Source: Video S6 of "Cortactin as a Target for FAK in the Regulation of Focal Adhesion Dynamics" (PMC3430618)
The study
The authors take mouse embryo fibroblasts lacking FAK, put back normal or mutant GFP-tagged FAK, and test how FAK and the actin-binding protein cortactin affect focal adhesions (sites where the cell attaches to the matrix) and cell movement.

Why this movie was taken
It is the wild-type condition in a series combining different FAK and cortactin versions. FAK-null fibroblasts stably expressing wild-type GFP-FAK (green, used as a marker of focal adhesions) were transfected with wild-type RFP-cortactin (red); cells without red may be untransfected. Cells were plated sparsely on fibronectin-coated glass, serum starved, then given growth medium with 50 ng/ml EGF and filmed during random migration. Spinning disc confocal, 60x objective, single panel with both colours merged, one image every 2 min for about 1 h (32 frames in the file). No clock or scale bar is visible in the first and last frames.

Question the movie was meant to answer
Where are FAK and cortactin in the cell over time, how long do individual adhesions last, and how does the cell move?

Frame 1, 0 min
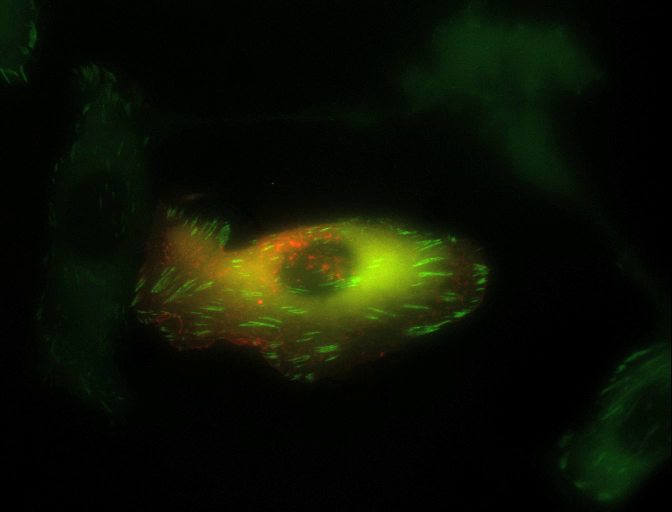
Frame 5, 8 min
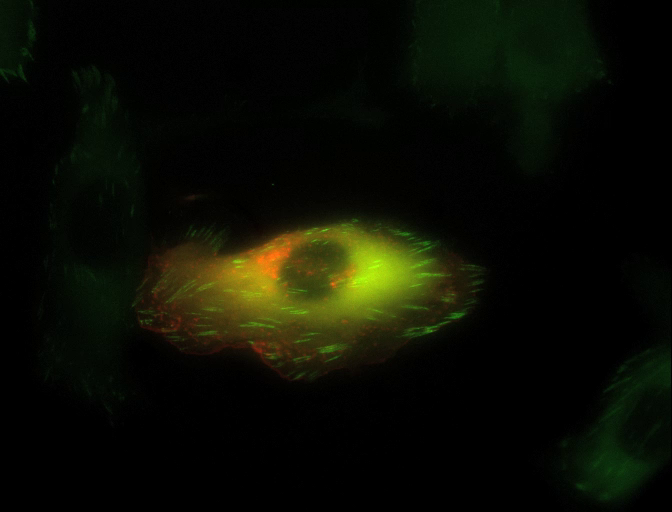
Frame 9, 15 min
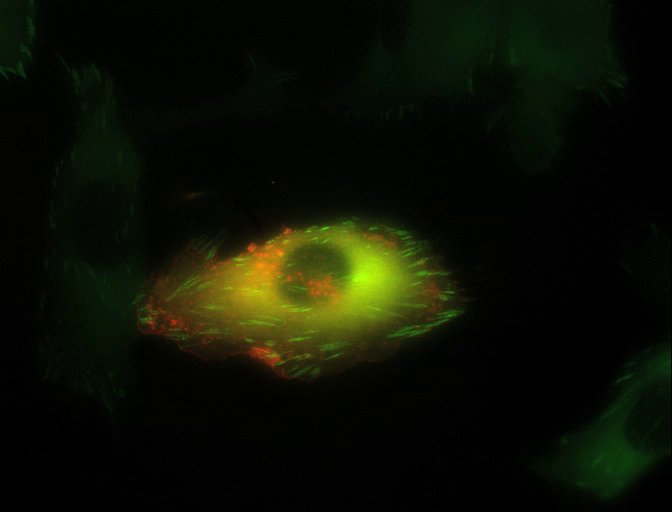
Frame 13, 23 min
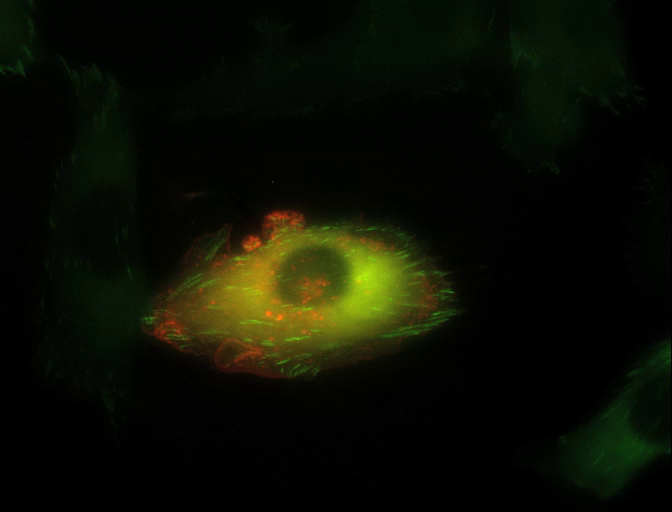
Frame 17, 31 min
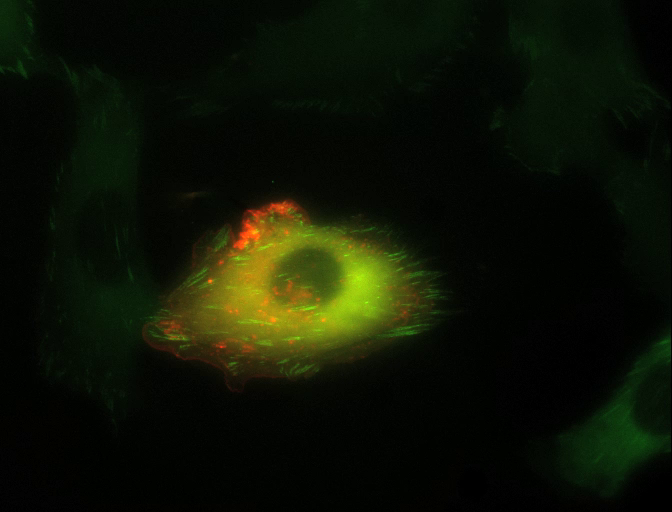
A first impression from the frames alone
A perinuclear cortactin cluster disperses just before two cortactin buds appear at the nearest margin. Seen: a dense cortactin cluster sits between nucleus and upper margin until about 12 min. By 14-15 min it breaks into puncta, some near the margin, while another group gathers over the nucleus. Two discrete cortactin spots appear at that margin at 15 min and grow into ruffling lobes. Established elsewhere: endosome traffic can deliver Rac activators and set off local ruffles. Inference: the place and timing fit delivery of actin-assembly machinery from the cluster, which would explain why a new front arises beside the nucleus and not at an existing edge. It happens once here, so chance is quite possible.

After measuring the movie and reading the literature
Cortactin cluster by nucleus loosens before nearby ruffles
In the one cell seen, a clump of the actin-regulating protein cortactin beside the nucleus loosened a few minutes before two small ruffles grew from the facing cell edge, but nothing shows that the clump caused or supplied them.

What cannot be tested comes first: nothing in this movie can show whether material moves from the cluster to the edge. Frames are two minutes apart and there is no vesicle or Rac marker. All counts are one cell, one dispersal, two buds.

The observation holds. A bright cortactin clump beside the nucleus loses about 12-fold of its excess between 10 and 15 min, or about threefold by 17 min on a second measure. Its red/green ratio falls while nearby cytoplasm barely changes, and adhesions stay sharp, so thinning or gross defocus is unlikely. Two spots absent in frame 8 appear in frame 9 at the facing margin and grow into ruffling lobes. Correction: puncta over the nucleus are present from the start and regroup.

The delivery idea is mixed. In its favour, the buds are by far the strongest of 24 edge sectors and both face the cluster, a match noticed after the fact. Against it, the left tip, lower margin and right upper margin all rise beyond noise one frame before the buds, though these rises are small and themselves follow the start of cluster loss. One bud gains roughly three times the cluster's excess by frame 13, and GFP-FAK enters too, so bulk supply fails; a catalytic trigger survives. Perinuclear signal builds up below the nucleus as the upper-left signal falls, as if the compartment loosens and partly regathers during repolarisation. Identity is inferred, and some signal later returns upper left. Edge retraction also precedes budding, so a shared cause is possible.

None of five other movies repeats the sequence, but all carry mutant FAK or cortactin. One S11 cell partly loses a similar cluster without a visible bud, with cropping and bleaching caveats. Cells in S7 and S9 ruffle without visible cluster loss.

The paper's Fig. 8B very probably shows one of these buds, used for adhesion lifetime; I found no mention of the cluster, and Figs. 6, 9 and S1 do not address it. Endosome position is already known to control EGF ruffling, and moving recycling endosomes outward drives protrusion. What remains new is a single coincidence. Ordinary EGF ruffling beside a shifting endosome-like compartment is my best reading at 60%, with delivery at 20%. Second-scale imaging with photoconvertible cortactin and a Rac reporter would decide.

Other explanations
1. Local delivery of Rac activators or actin machinery from the cluster triggers the buds: about 20%. For: order (2-6 min), both buds face the cluster (bud 1 about 23 px from its centroid, coordinates), strongest 2 of 24 sectors, and published endosome-Rac ruffling. Against: no punctum linkable to a bud at 2 min; bulk supply insufficient (catalytic trigger not excluded); 3 of 3 distant sites rise one frame earlier; n=1. The place match is post hoc and the two neighbouring buds are not independent.
2. A shared upstream change (edge retraction, lost tension, repolarisation) shifts the compartment and frees that margin to ruffle: about 15%. For: mask area falls 40,000 to 35,900 px over frames 1-8 and the upper-left and right edges retract before budding. Against: timing only; no tension readout.
3. The cluster merely leaves the focal plane: about 5%. For: one plane imaged. Against: adhesions stay sharp.
Cases elsewhere, all weak: S11 upper-right cell cluster excess 114,000 (frame 1) to 63,300 (13) with no new bud at its visible margin, but it is cut by the frame, the loss is partial, and the measure later rises to 108,500 as the reference bleaches. Ruffles without visible cluster loss: S9 left edge frame 7 and S7 frames 25-32.

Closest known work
Nearest opened: PMC5469940. Endosome position controls EGF-induced, Rac-dependent ruffling; loss of myosin VI shifts RAB5/APPL1 endosomes to the nucleus with F-actin and reduces ruffles; it cites Palamidessi 2008 for Rac recycled from endosomes to local protrusions. Same: the link from endosome position to ruffles. Differs: HeLa and knockdown, no cortactin-cluster dispersal timed against a bud. Left as new: only a single uncontrolled time-and-place coincidence.
PMC12227070 (opened): moving Rab25 endosomes outward drives F-actin protrusions; differs by forced relocation, FMNL1 formin, no cortactin cluster.
PMC3431376 (opened): cortactin and ACK1 in EGF receptor downregulation; no dispersal or budding.
Abstract or its opening only: PMC3938722 (Rab5C and growth-factor Rac ruffling), PMC6199335 (cortactin in endosomal trafficking), PMC8042924 (Rac1 photoactivation makes ruffles).

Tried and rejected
Nucleus thresholding was unstable; replaced by disc tracking. Small-scale top-hat in the cluster box misses the loss (83 at frame 6, 69 at 8, 118 at 9) because it subtracts compact bright masses and bud 1 enters the box; this measure goes against the dispersal, and the wider-background and angular measures were preferred because they find the visible cluster. An idea of a strong cell-wide ruffling burst was dropped: the edge outside the bud sector rises only 2.55 (frame 6) to 3.04 (8), then 2.35 (13), and the sector scan shows small rises elsewhere. Cluster-to-bud puncta tracking was not attempted; 2 min steps make matches ambiguous.

